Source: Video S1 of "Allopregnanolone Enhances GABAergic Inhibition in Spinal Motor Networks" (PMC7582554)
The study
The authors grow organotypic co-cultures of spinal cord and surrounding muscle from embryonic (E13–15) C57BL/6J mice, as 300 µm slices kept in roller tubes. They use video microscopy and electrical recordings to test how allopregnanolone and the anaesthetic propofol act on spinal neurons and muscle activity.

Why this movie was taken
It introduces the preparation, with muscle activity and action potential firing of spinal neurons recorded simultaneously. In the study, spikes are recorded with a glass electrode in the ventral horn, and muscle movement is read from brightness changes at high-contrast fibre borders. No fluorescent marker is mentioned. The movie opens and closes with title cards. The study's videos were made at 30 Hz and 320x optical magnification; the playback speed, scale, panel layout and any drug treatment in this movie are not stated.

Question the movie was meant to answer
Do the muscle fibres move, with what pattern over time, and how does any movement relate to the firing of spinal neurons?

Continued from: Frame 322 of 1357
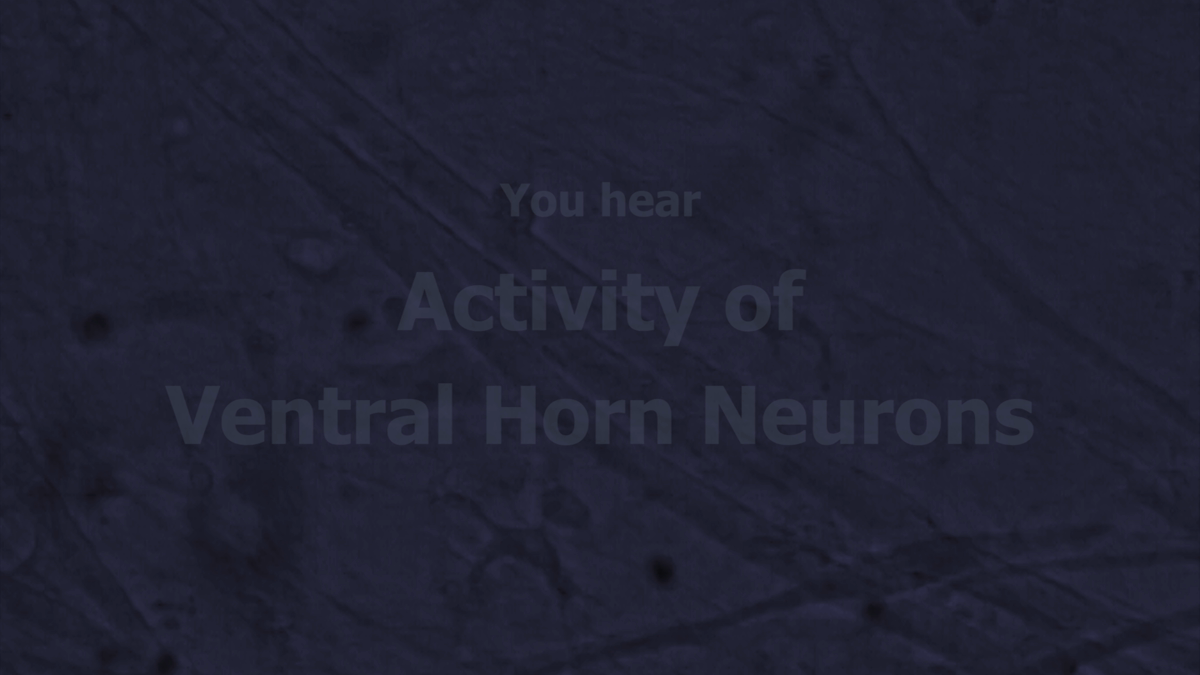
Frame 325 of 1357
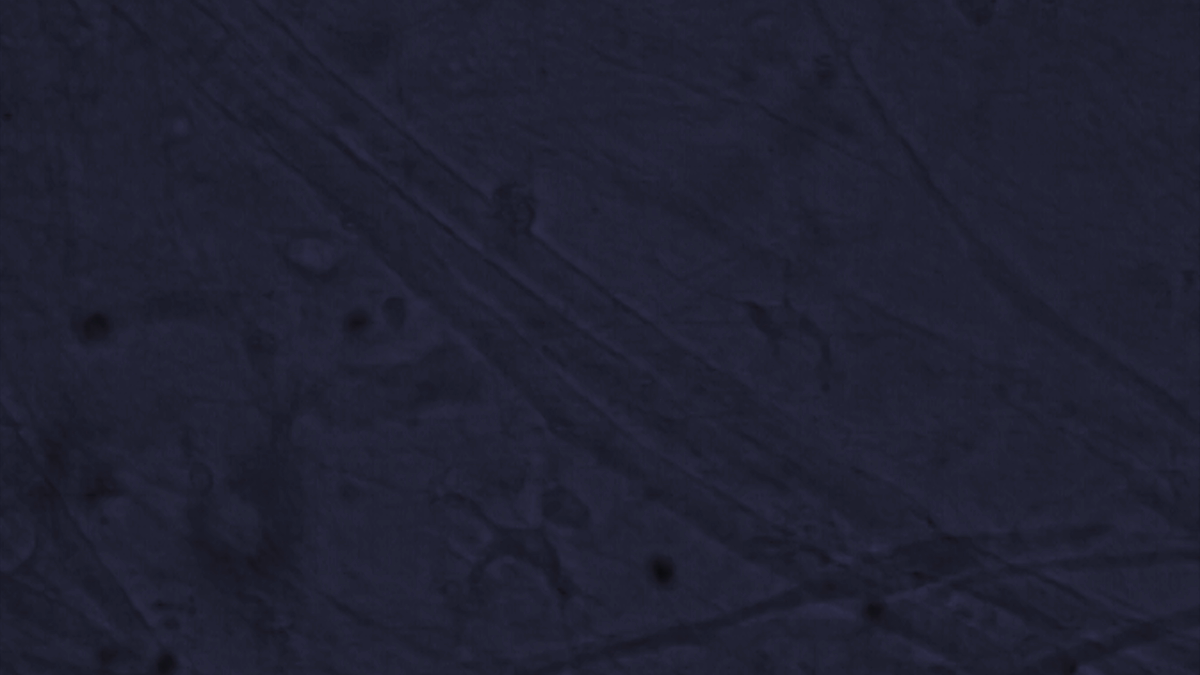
The muscle fibres show no shortening over these three frames: as the caption vanishes, the borders of the central bundle, the granular rounded cell on its edge, the branched cells and the dark bodies all stay in place. At 30 frames per second in real time this is about a tenth of a second, so it adds little to the earlier stillness, and a held image remains the likeliest explanation. Whether ventral horn neurons are firing cannot be judged from the frames.

The uncovered fibres have smooth outlines and no cross-striations that can be made out in this dim view. That does not mean they lack sarcomeres. In cultured muscle, young myotubes can contract while their myofibrils are still thin and poorly aligned with one another, and fine banding could also be lost here. Maturity is therefore better judged by whether the fibres pull on their borders than by their appearance at rest.

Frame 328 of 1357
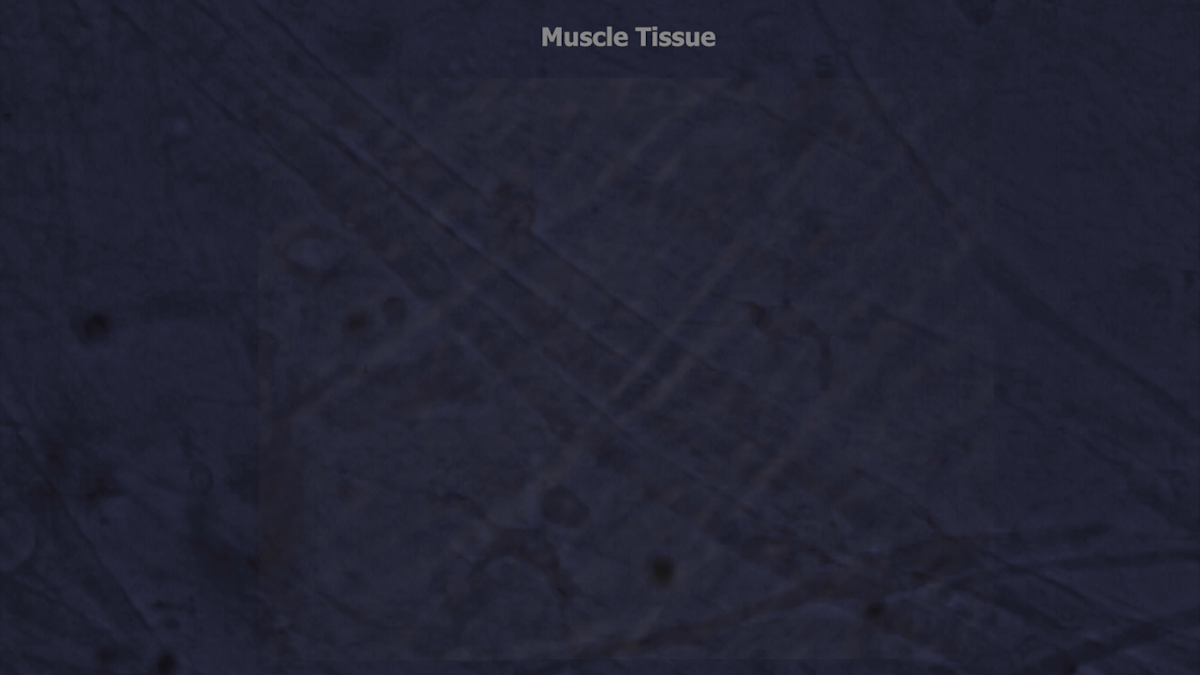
The muscle in the background has not contracted or grown new fibres: its central bundle, branched cells and rounded cells stay in place while a second view, labelled "Muscle Tissue", fades in over them. The pale, nearly parallel bands that now cross the bundle belong to that other view. Its arrival supports treating the earlier backdrop as a held image, with the actual recording probably about to play in this panel.

Even half-transparent, the new view suggests several long fibres lying closely side by side, more densely than in the backdrop. Myoblasts probably aligned and fused along a common axis there. Such packing would give many high-contrast borders for detecting movement, but it also complicates the reading, because neighbours joined by matrix can drag one another. Fibres moving together would therefore not by themselves prove shared motoneuron drive; one strong fibre could pull passive ones. No contraction can be judged during the fade.

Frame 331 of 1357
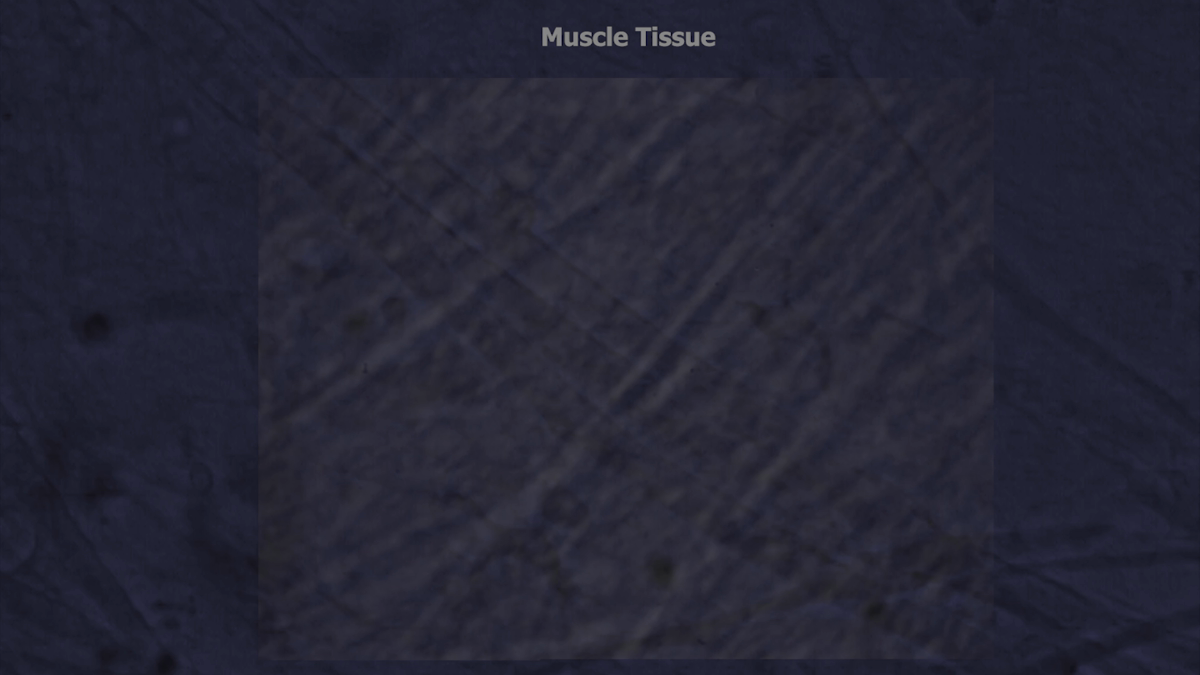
The muscle shows no contraction that can be judged here, because the recorded view is still fading in over the held backdrop; the bands grow stronger because of the blend, not because the fibres changed. Now clearer, this tissue contains many long fibres on nearly one oblique axis, with one straight, sharply bordered fibre, or pair of fibres, near the middle and grainy material between the others. Myoblasts probably aligned and fused along one shared direction here.

This alignment affects how contraction should appear. When activated, myosin would pull actin along the fibre axis, so these fibres should mostly work in the same direction. A smooth border sliding along its own length changes local brightness little. The clearer signs would be granules shifting along the fibre, sideways bowing, or slight thickening, since a fibre that shortens keeps nearly the same volume. Whether ventral horn spikes accompany any of this remains unknown from the frames.

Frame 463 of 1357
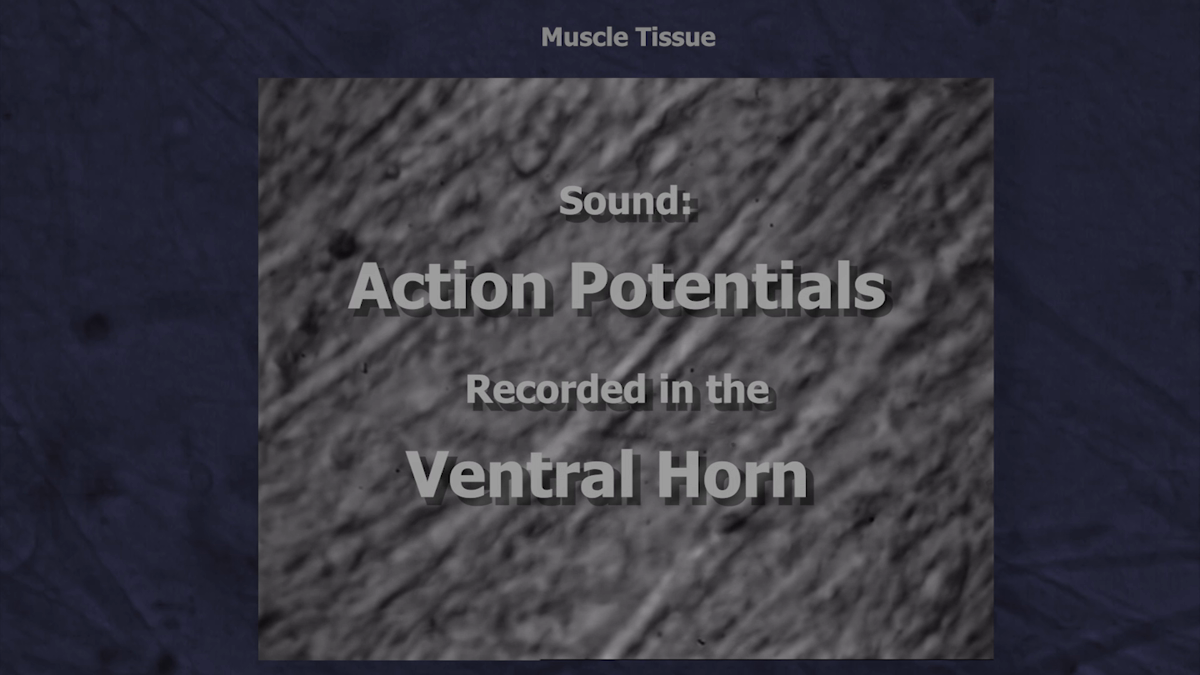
The muscle is now contracting repeatedly. In the live view the dark bodies, the ring-shaped cell and the central fibres jump together to one side and return, near frames 352, 382 and 403, then jump again at 433. If playback is real time these jumps come 0.7 to 1 second apart. Tiny specks, probably dirt in the optics, stay fixed, so the tissue moves rather than the panel, and the repeated return makes steady drift unlikely.

The shifted position is probably the contracted one. The tissue reaches it within about 0.1 to 0.2 seconds, recoils most of the way in the next 0.2, then creeps back to the same place and waits. That fits calcium switching on actin and myosin quickly, with reuptake and elastic matrix restoring length more slowly. The contraction beginning at 433 differs: it relaxes about halfway, rises again and is still held a second later as the caption appears, probably because renewed drive arrived before relaxation finished.

The dark gap beside the central fibres narrows with each jump, so they are probably also dragged or tilted by shortening neighbours. Such broad movement fits many fibres activated together, as by a spinal burst. The caption says ventral horn spikes are audible; their timing remains unknown here.

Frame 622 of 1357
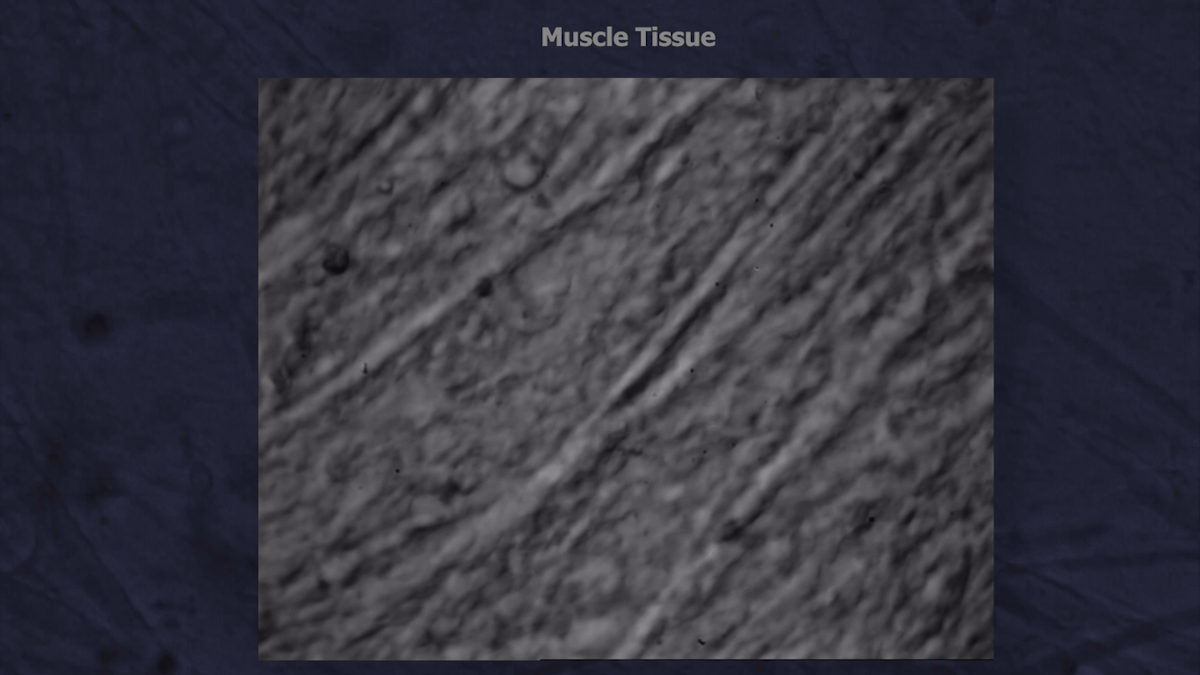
The muscle keeps contracting, at a roughly steady pace. After relaxing near frame 469, the dark bodies, ring-shaped cell and central fibres jump in the same direction five more times, near frames 475, 502, 529, 562 and 586, which is every 0.8 to 1.1 seconds if playback is real time. The dark gap between the central fibres closes with each jump and reopens as the tissue recoils, though tilt through the focal plane could also change it.

Two contractions are compound. The one at 529 only half relaxes before a smaller second rise. The one at 586 recoils most of the way, then builds slowly again to about four-fifths of its first size near 613, so movement lasts about 0.9 seconds before rest returns. The others are largely over within about 0.4 seconds, as single twitches or brief volleys would be. Renewed drive from motoneurons within the same episode probably produces the second rise, although muscle pacing could do so too.

The dark body near the ring-shaped cell moves about two and a half times as far as the one across the central fibres, while fixed specks stay put. The tissue is therefore deforming, probably because active fibres pull hardest on one side and matrix anchors the other. The repeated direction suggests much the same fibres are recruited each time; the spike sound cannot be judged here.

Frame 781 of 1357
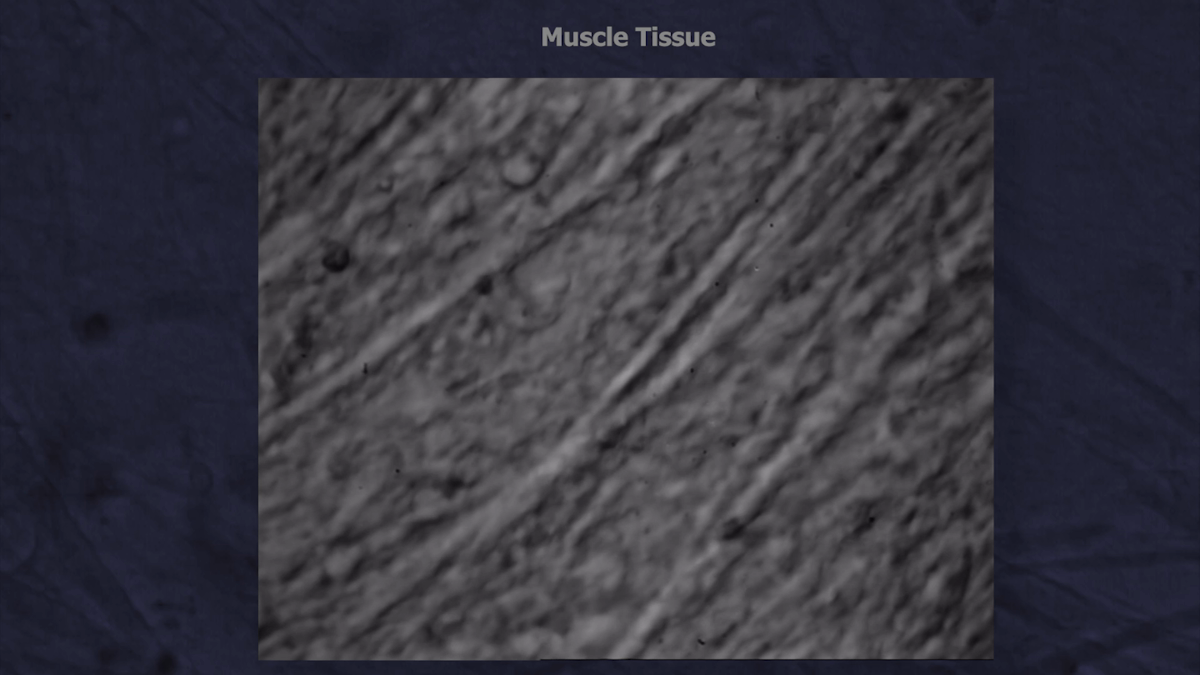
The muscle contracts five more times at nearly full size, near frames 634, 661, 694, 733 and 769, or every 0.9 to 1.3 seconds if playback is real time, with the tissue back near rest at the end. Fixed specks stay put. The first and fourth are each followed about half a second later by a smaller contraction, roughly two-thirds as large, before the tissue settles.

The full contractions are alike: the dark body near the ring-shaped cell travels almost the same distance each time. The dark body across the central fibres always moves less, about two-fifths as far, and shrinks its movement in the same proportion during the small contractions. Movement also declines smoothly from the central fibres toward that far side. This points to the same group of fibres pulling against the same anchored tissue, so the pattern of recruitment probably stays similar while its strength varies.

The smaller follow-up contractions could be a second, weaker volley from the same motoneurons, or fewer fibres joining while others recover. A pacemaker within the muscle could also give a steady beat with occasional echoes. The slow tail back to rest probably reflects calcium reuptake and elastic recoil. Neither spinal drive nor muscle pacing is settled without the spikes.

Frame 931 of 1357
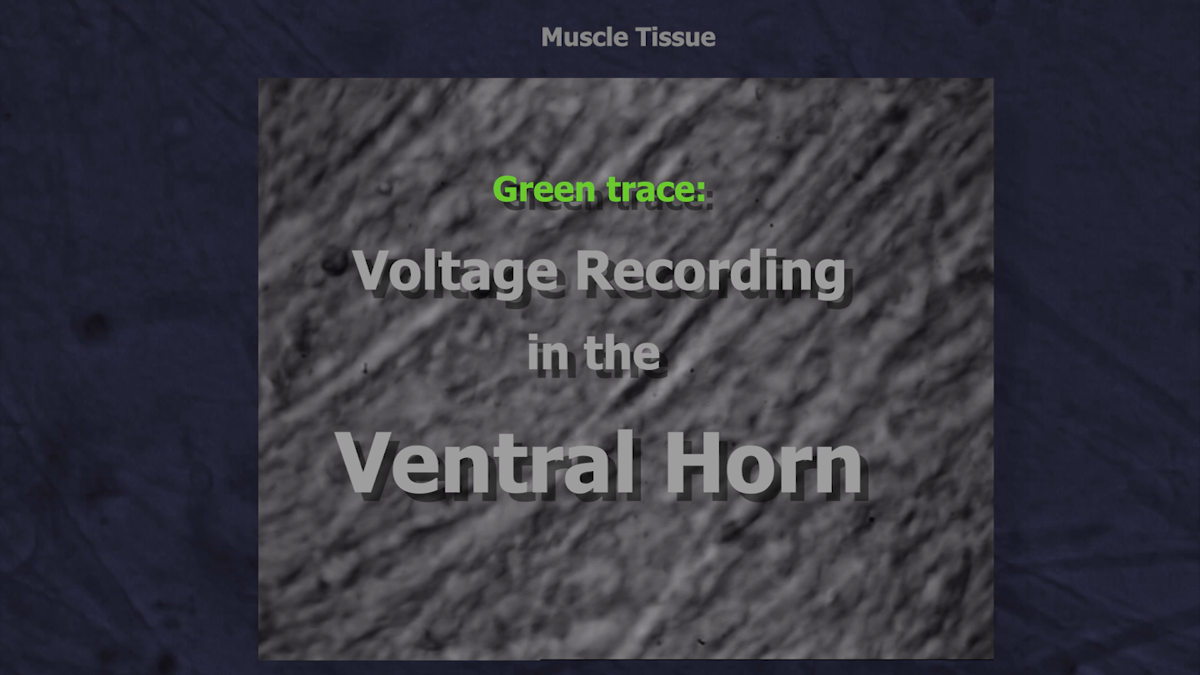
The muscle contracts fully four more times, near frames 805, 844, 874 and 915, which is every 1.0 to 1.4 seconds if playback is real time. A smaller contraction follows the third by about half a second. Each time the central fibres and both dark bodies shift in the familiar direction, the gap between the fibres closes, and the tissue then returns to the same resting place. The lettering hides much of the centre later on, but the tissue around it still shows these movements.

The small displacement at the start of this stretch is the tail of the previous contraction, decaying smoothly to rest before the next jump. The jump itself takes about 0.1 to 0.2 seconds, most of the recoil a few tenths more, and the last part is slow, as expected if activation is brief and relaxation waits on calcium reuptake and elastic recoil. Rest then lasts from a few tenths of a second to about half a second, so the muscle works as a slow, roughly regular beat. Intermittent spinal bursts would suit that, but muscle pacing could do the same.

The caption announces a ventral horn voltage trace in addition to the sound. No trace is visible yet; once it appears, spike timing can be compared with fibre movement.

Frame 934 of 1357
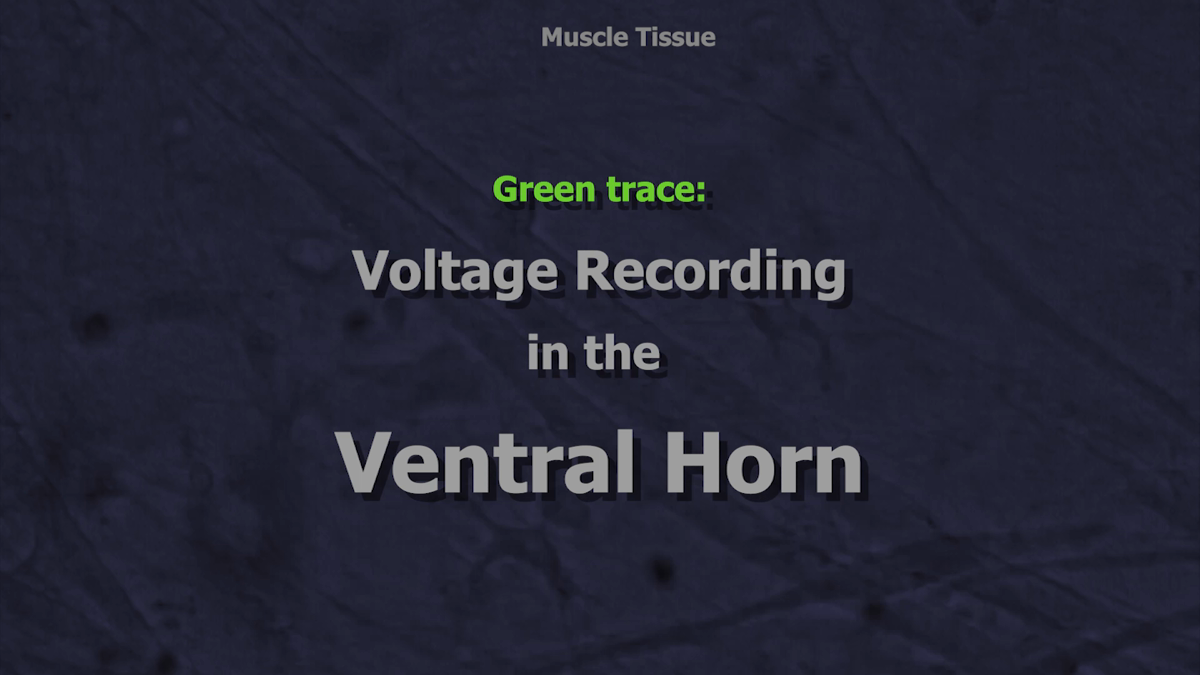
The muscle did not change state here: the live recording has been cut, and the earlier backdrop, with its crossing fibres, branched cells and dark bodies, is back in place. Those cells sit where they did before the contractions, which further supports a held image, so the sudden stillness is not relaxation or a drug effect. The last live view, with the central fibres near rest, closes the contraction record for now.

The caption still promises the ventral horn voltage, but no trace is drawn yet. If the next segment is a new stretch or a replay, the contractions already seen may not line up with it one for one. If spinal drive is responsible, each spike burst should begin just before the fibres shift, and movement should outlast the last spikes, because calcium reuptake and elastic recoil are slower than spikes. Muscle pacing would instead give contractions without a matching burst.

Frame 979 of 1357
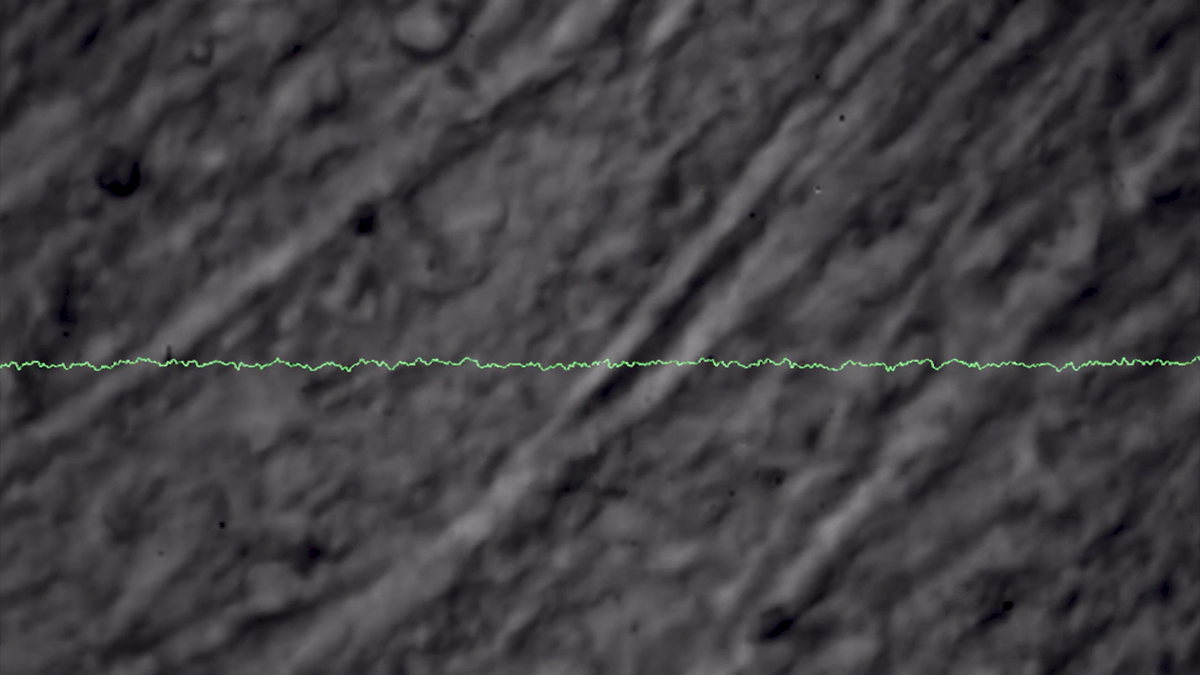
Ventral horn bursts now precede muscle shortening. As the live view fades in, the electrode records a tight group of spikes of shrinking size while the tissue is still in place; three frames later, about 0.1 seconds if playback is real time, the dark bodies have shifted in the familiar direction, and large, widely spaced spikes follow while they are displaced. The spikes stop and the tissue recoils.

About 0.9 seconds after the first burst a second begins from a silent baseline: some ten spikes crowd the trace near frame 967 while the fibres have barely left rest. Three frames later the dark bodies are strongly displaced and the central gap is closed, with one large spike left. The trace is then flat as the fibres relax, and they are close to rest by frame 979.

This order favours spinal drive over independent muscle pacing: firing starts first, shortening follows within about 0.1 seconds, and relaxation outlasts the spikes, as calcium reuptake and elastic recoil should. Two pairings, the first seen through the fade, are still a small sample. Within the second burst the spikes shrink and then partly regrow, probably as sodium channels inactivate during rapid firing and then recover, though different neurons at different distances could look similar.

